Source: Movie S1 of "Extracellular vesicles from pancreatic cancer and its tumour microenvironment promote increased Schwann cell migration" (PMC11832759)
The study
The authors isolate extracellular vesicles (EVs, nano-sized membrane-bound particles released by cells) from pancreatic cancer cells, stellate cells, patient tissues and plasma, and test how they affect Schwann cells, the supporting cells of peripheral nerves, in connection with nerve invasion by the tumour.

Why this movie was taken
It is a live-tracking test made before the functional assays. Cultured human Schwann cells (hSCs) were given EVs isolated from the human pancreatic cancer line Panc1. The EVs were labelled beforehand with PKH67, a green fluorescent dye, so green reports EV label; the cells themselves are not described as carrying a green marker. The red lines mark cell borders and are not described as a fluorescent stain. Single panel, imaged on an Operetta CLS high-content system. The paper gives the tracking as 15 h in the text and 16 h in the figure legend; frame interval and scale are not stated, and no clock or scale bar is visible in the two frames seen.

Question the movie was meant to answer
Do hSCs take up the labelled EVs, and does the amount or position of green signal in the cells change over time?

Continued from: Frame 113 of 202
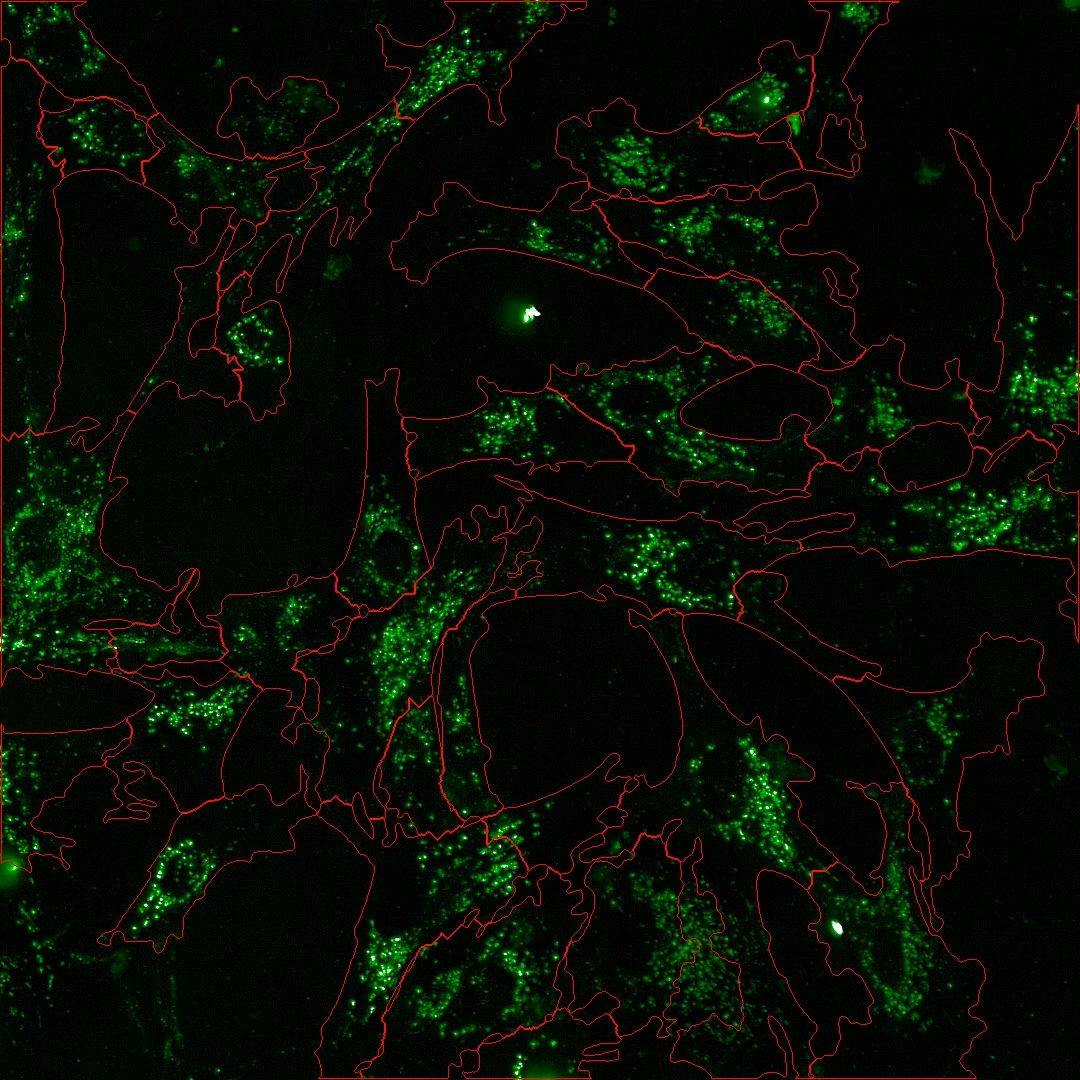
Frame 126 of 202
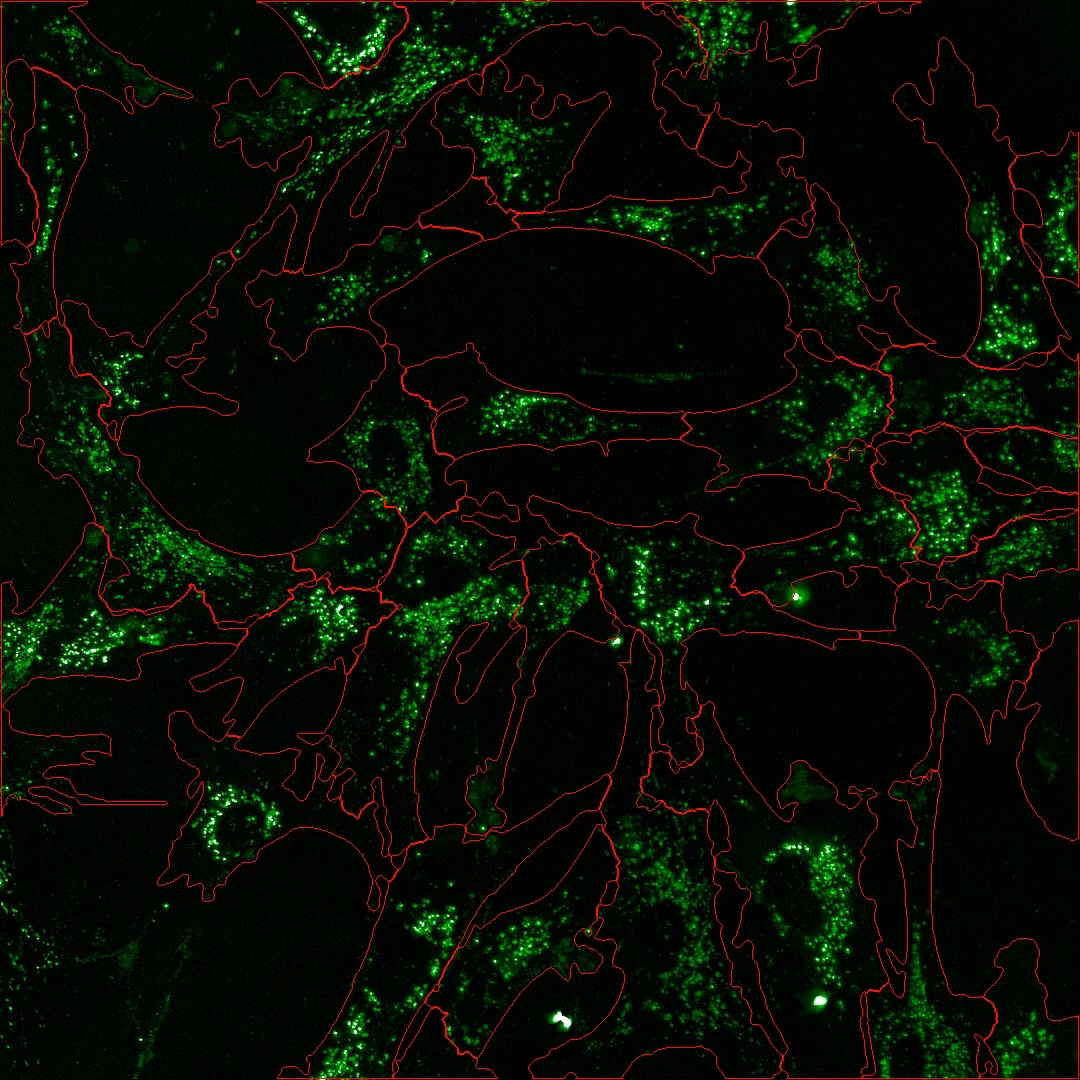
The Schwann cells are repositioning and still loading, and their EV stores follow the cell bodies. Field-wide punctate PKH67 signal has risen by about 15 per cent and puncta by about a tenth, but displacement is what reshapes the picture. The ringed cell left of centre had a long, nearly empty process; its body now appears to have moved up into that territory, with puncta still around the dark oval, as if the nucleus and endosomes followed a leading process. The lower-left ringed cell has probably drawn in its tail: puncta that trailed along it now form a tighter, brighter ring, so concentration alone could explain its brightening. Cells from the left edge seem to have stretched along the gap, their puncta aligned in rows, probably along microtubules.

A faint streak of puncta lies in open ground near a former cell edge, supporting residue left during retraction, although a thin unsegmented process could look the same.

In the lower right, the very bright body now lies by the one-sided cell, which has probably moved down, rather than clearly with the ringed neighbour. My case that the ringed cell carried it is therefore weaker.

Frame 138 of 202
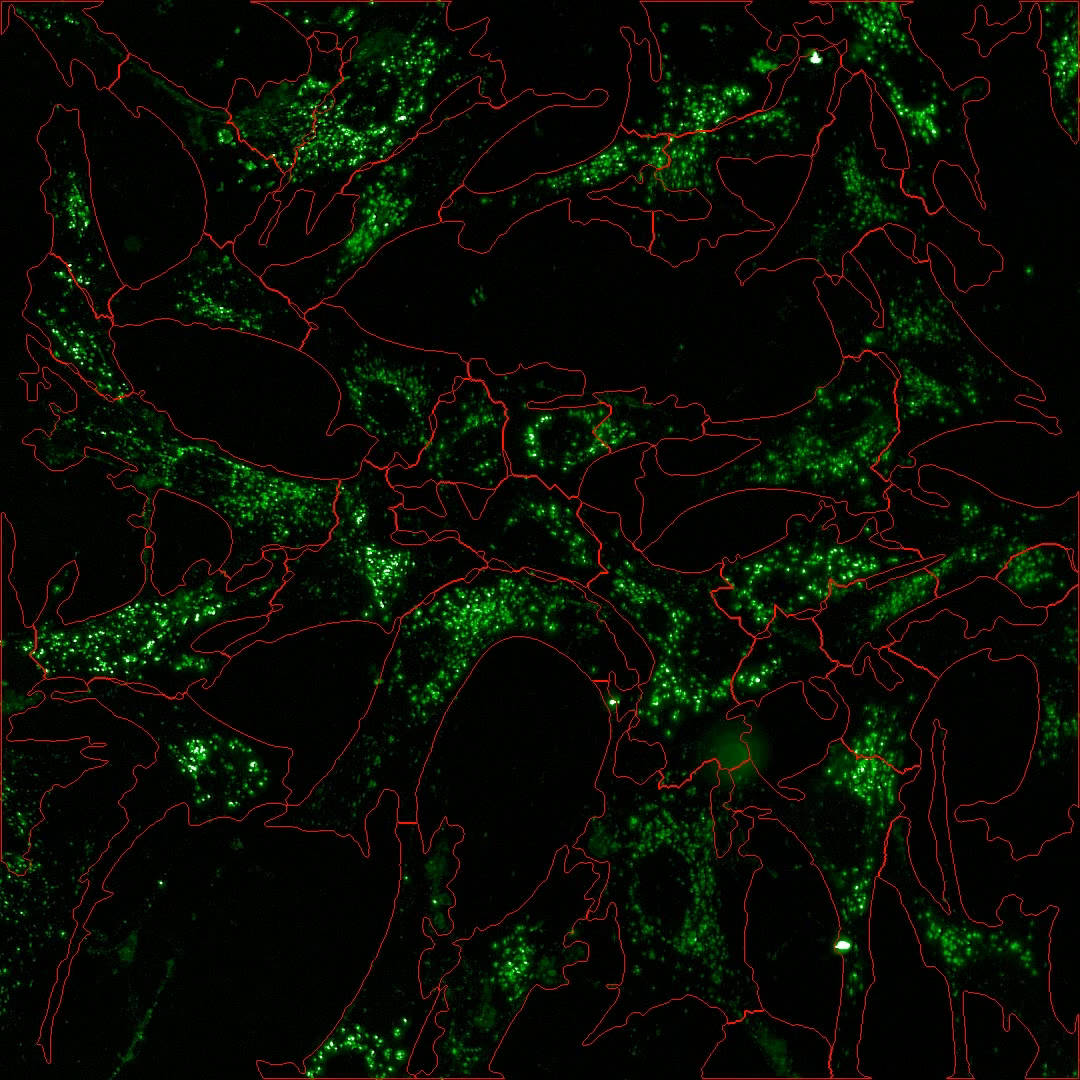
The Schwann cells are mainly rearranging their tumour EV stores as they change shape; overall PKH67 load still looks similar. Beneath the wide gap, a stretched cell with puncta heaped at one end of its dark oval has become compact, and puncta now ring that presumed nucleus. To its right, a cell with puncta flanking its oval now carries most of them below and to one side. Such shifts fit endosomes staying tethered to microtubules while the nucleus and cytoskeleton reposition, so ring and one-sided cluster are probably interchangeable layouts rather than stages of uptake.

Farther right, loaded cells have probably crawled upward, opening bare ground. The one-sided lower-right cell seems to have stretched upward, with the very bright body still in its lower end, favouring attachment or engulfment there.

The streak in the gap, which I took to support residue, has gone; a retracted thin process now seems likelier. The lower-left streak persists nearly in place, so residue remains possible there.

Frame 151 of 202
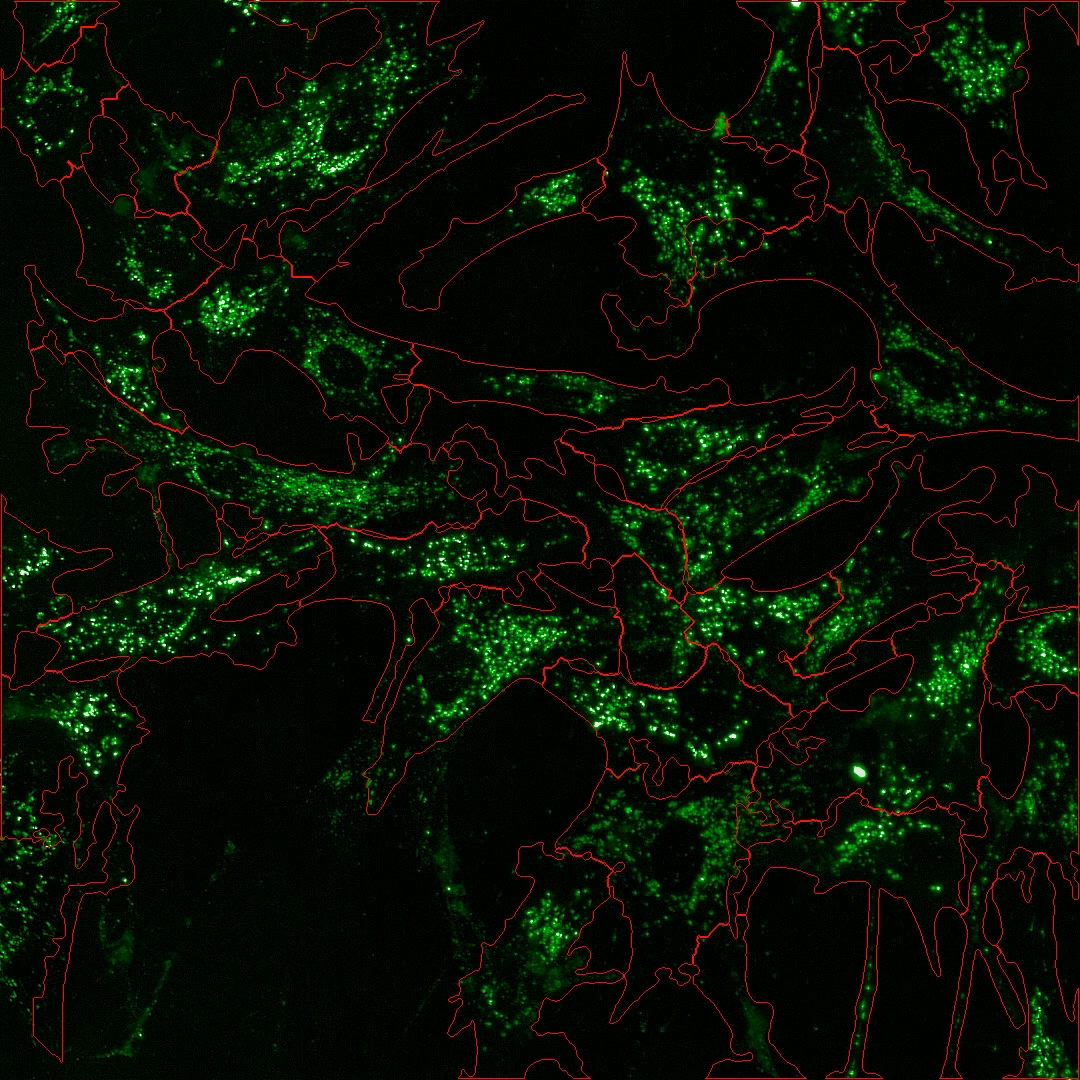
The Schwann cells keep crawling with a growing EV load, and their retreating ends show that some label travels last. In the lower right, the loaded body has probably moved upward, leaving a slender tail with puncta strung along it. The very bright body moved up too and now sits within the broad part of that cell, which further favours attachment or engulfment, perhaps with transport along the tail.

The arched lower-centre cell has drawn most of its puncta into a compact body, leaving faint ones outside its outline where its left limb had been. Retraction could shed such material, but a thin unsegmented tail looks the same.

The lower-left ringed cell has left its place; the bright cluster now at the left edge may be that cell. The ringed cell left of centre shifted slightly with its ring intact, consistent with endosomes held around the nucleus. It now carries roughly one and a half times the punctate signal it had at frame 76, in about as many puncta, as expected if later vesicles join or fuse with endosomes already there. Field-wide, punctate signal is up by about a fifth since frame 138 and puncta by about a tenth. Compaction brightens a cell locally but should not raise the total much, so continued uptake is likely, with loaded cells entering the field as the main alternative.

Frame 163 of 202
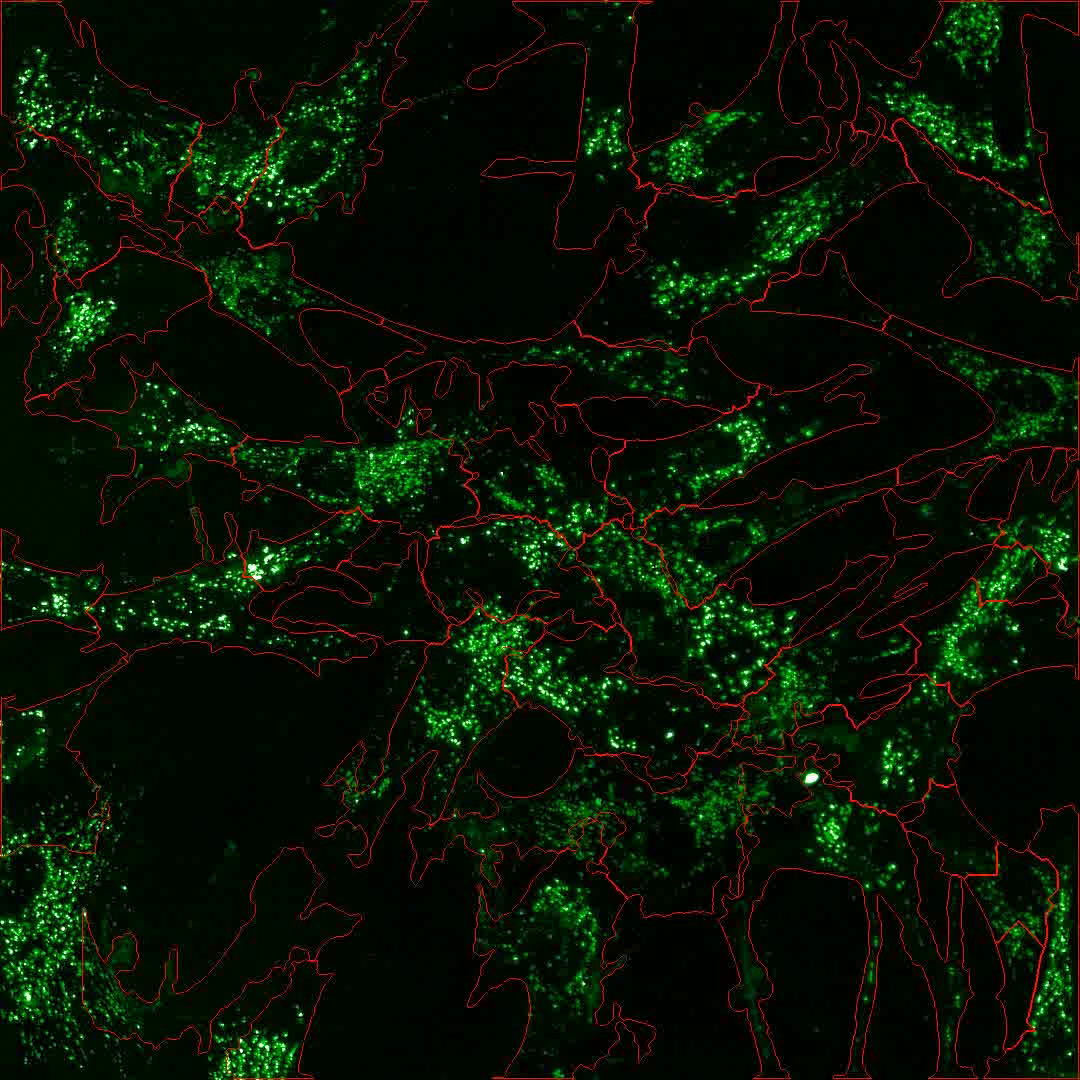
The Schwann cells keep reshaping around a load that looks roughly stable, while individual stores spread or bunch with the body. The long cell that lined the gap at the left, its puncta in rows, has probably contracted, because fine puncta now pack one dense patch. At the lower-left edge, a heavily loaded cell has spread or crawled in, and its puncta fan outward in rows, as expected if endosomes lie along microtubules radiating into a spreading margin. This covers the persistent faint streak, so its origin stays unresolved.

Right of centre, large puncta now ring a dark, presumably nuclear, oval. Farther right, cells have moved away from a rounded bare gap, leaving little visible label, so any shedding there is slight.

In the lower right, the loaded upper body and the lower cluster have become separately outlined. The very bright body has shifted leftward to a border while that cluster barely moved. They may have been two overlapping cells, so my case for engulfment and transport along a tail is weaker.

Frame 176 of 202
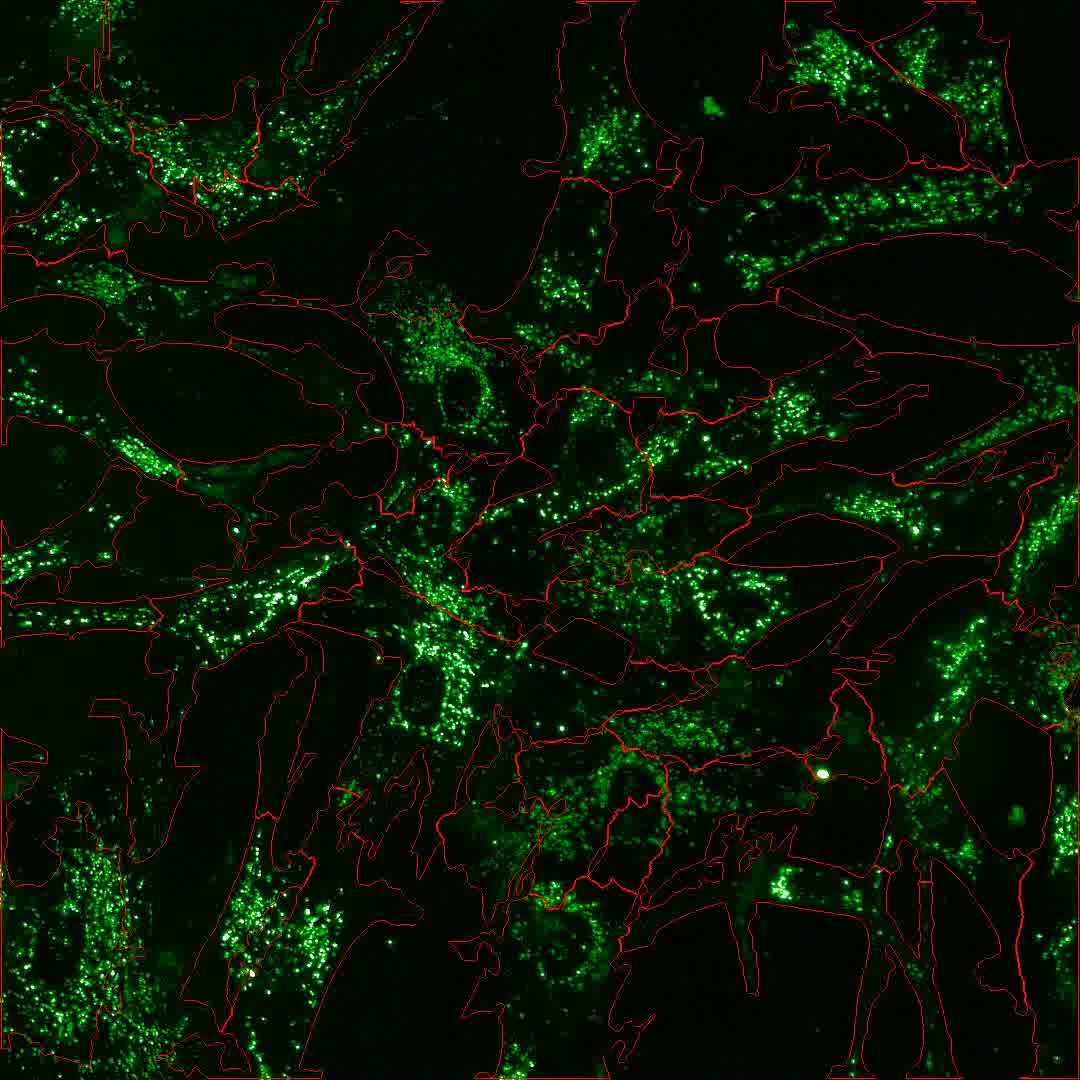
The Schwann cells continue to crawl and reshape while EV signal in the field creeps up by almost a tenth, most of it in the loaded cells spreading in at the lower left, and their stores unpack as readily as they bunch. Left of centre, the dense PKH67 patch is gone from its old position. Just above and to the right, puncta now ring a dark, presumably nuclear, oval, with most gathered on one side. If this is the same cell, it has migrated and rearranged its endosomes around the nucleus. The ringed cell right of centre shifted only slightly and keeps its large puncta, so some perinuclear stores persist through neighbour turnover.

The wide lower-left gap is being filled: the loaded cell at the bottom edge has probably crawled upward into it, and new outlines suggest thin, puncta-poor processes there too. Migration therefore adds label to this part of the field without requiring new capture.

The very bright lower-right body has barely moved while nearby puncta clusters shifted away, so it may be stuck to the substrate or another cell, further weakening my engulfment interpretation.

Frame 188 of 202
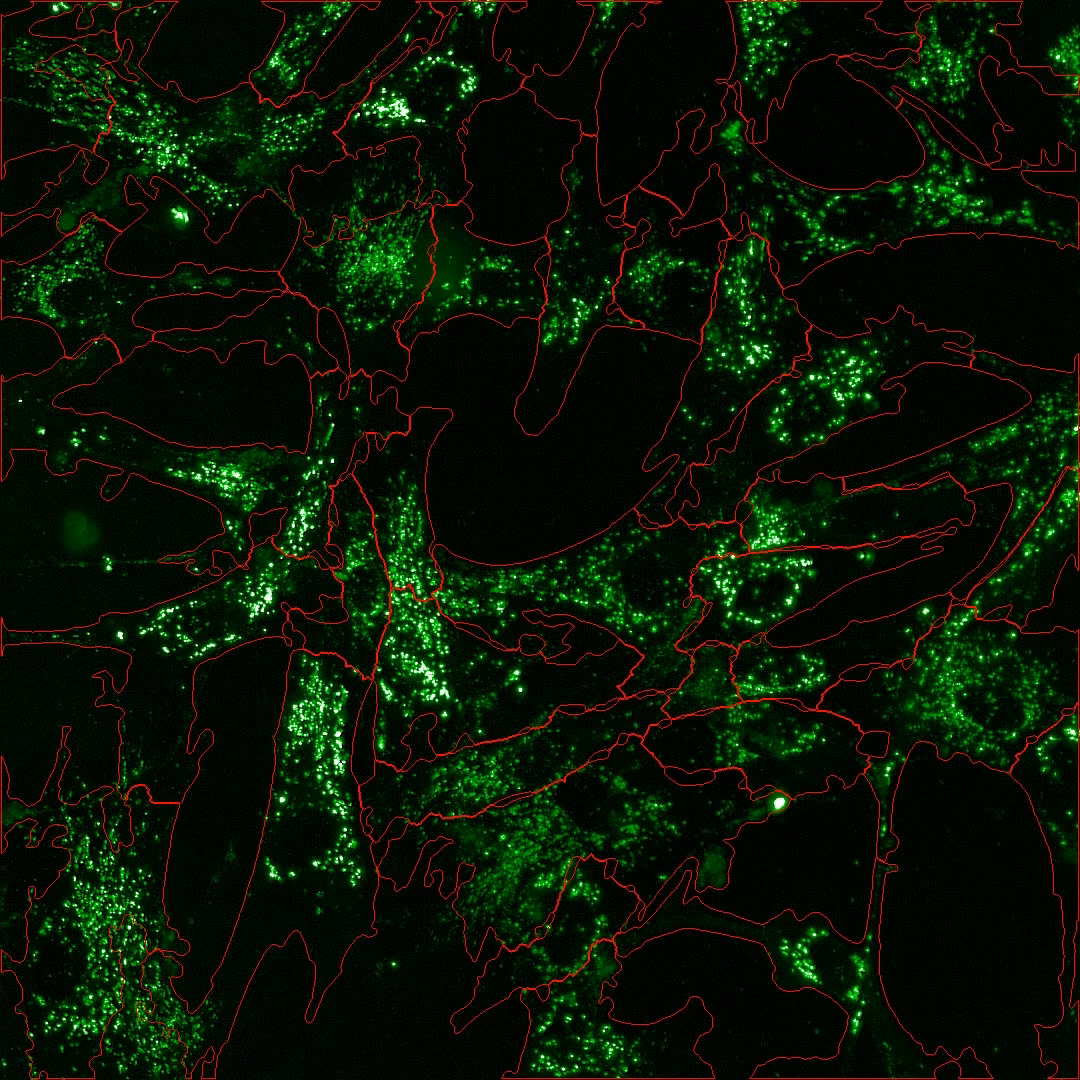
The Schwann cells pull apart and crowd around a newly opened central gap, taking almost all their EV label with them. Ground that held several loaded cells is now nearly free of PKH67 puncta, so shedding there was slight and the label is firmly cell-associated. The ringed cell left of centre has probably retreated up and leftward: fine puncta now form a dense, fanned patch there, with no clear ring. A cell above the gap extends a puncta-poor tip into it, again holding its label behind.

The lower-left loaded cell that was advancing has probably crawled farther upward, its puncta stretched along its body. Toward the right edge, an elongated cell seems to have spread, with puncta scattered around a dark, presumably nuclear, oval. The right-of-centre ring survives with little displacement. At the left, a thin punctate strand crosses open ground, perhaps a retraction fibre or unsegmented process. Field-wide punctate signal is up by less than a tenth, so migration and shape change explain most of what is visible in this interval. It is nevertheless about 2.2 times the frame 76 level, more than rearranging the same stores should produce. Uptake has therefore probably continued while the cells crawled, with loaded cells entering from outside contributing an unknown share.

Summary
Schwann cells in culture are migratory and endocytic. In this movie they gathered Panc1 EV label throughout and kept it while crawling and changing shape. The film is 16 distinct images, each held for about a dozen frames, so over 15–16 h the steps are about 1 h and anything faster is unseen. At frame 1, label was sparse and concentrated in a few cells. By frame 26 (about 2 h) it had spread to most cells, and by frames 51–76 (about 4–6 h) nearly every cell body held PKH67 puncta, often around a dark, presumably nuclear, oval. Endosomes hauled inward along microtubules would produce this layout, though neither was marked. From frame 88 (about 7 h), migration and reshaping were most conspicuous, and stores shifted between rings, one-sided clusters and rows along elongated bodies. Loading continued underneath: punctate signal summed over the field paused at about 7 h and 11 h but rose about 2.2-fold from frame 76 to frame 188 (about 15 h), an average rate only a little below that of the first 6 h. No plateau was reached.

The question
The movie largely answers it for amount. Human Schwann cells acquire EV label: counted puncta rise from about 200 to over 2,000 by frame 76 and nearly 4,000 by frame 188, while open ground stays almost bare. Cells moving in and out contribute, notably at the lower left after frame 163, but one ringed cell that could be followed also gained about half again between frames 76 and 151. Position changes too, with perinuclear rings from about frame 38 that persist as a pattern to frame 188. These rings favour internalisation over surface binding, but flat images without membrane, nuclear or lysosomal markers cannot prove it. In rat Schwann cells given PKH67-labelled stem-cell EVs, three-dimensional imaging placed the label inside the cell, and live imaging showed EV clusters binding at processes and moving toward the cell body [PMC7016740]; hourly steps here cannot show that journey. Dye may also arrive on other carriers: lipoproteins and proteins co-isolated with EVs can transfer such dyes to cells, so a dye-only control would not be enough [PMC5699187]. Nor does the movie show cargo delivery, altered Schwann cell behaviour or a role in nerve invasion, and there is no EV-free comparison.

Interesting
1. Stores change layout as cells move. Rings and one-sided clusters appear in frames 76, 113 and 151, and fanned rows in frame 188. Endosomes may track the microtubule array while the nucleus shifts. Confidence is moderate for the layouts, low for the mechanism. Image nuclear, centrosome, microtubule and LAMP1 markers every few minutes, with and without dynein inhibition.

2. Neighbours load unequally. Frame 1 shows a few early collectors, and a small, dim cell at the upper left levels off at 30–40 faint puncta from frame 76 to frame 113 while the field total keeps rising. Schwann cell state, size or cell cycle could set uptake. Confidence is high for inequality, low for cause. Track single cells with nuclear and state reporters, and compare EV with dextran uptake.

3. Label occasionally lies outside outlines, as streaks or strands in frames 113, 151 and 188. A faint rounded body among the lower-left streaks stays in place for about 4 h, from frame 113 to frame 163, while cells around it move, which favours residue or a stationary remnant there. Migrating cells might leave labelled membrane, or thin processes might be unsegmented. Confidence is low. Add a membrane dye and a migrasome marker such as TSPAN4, then test whether unlabelled cells pick it up.

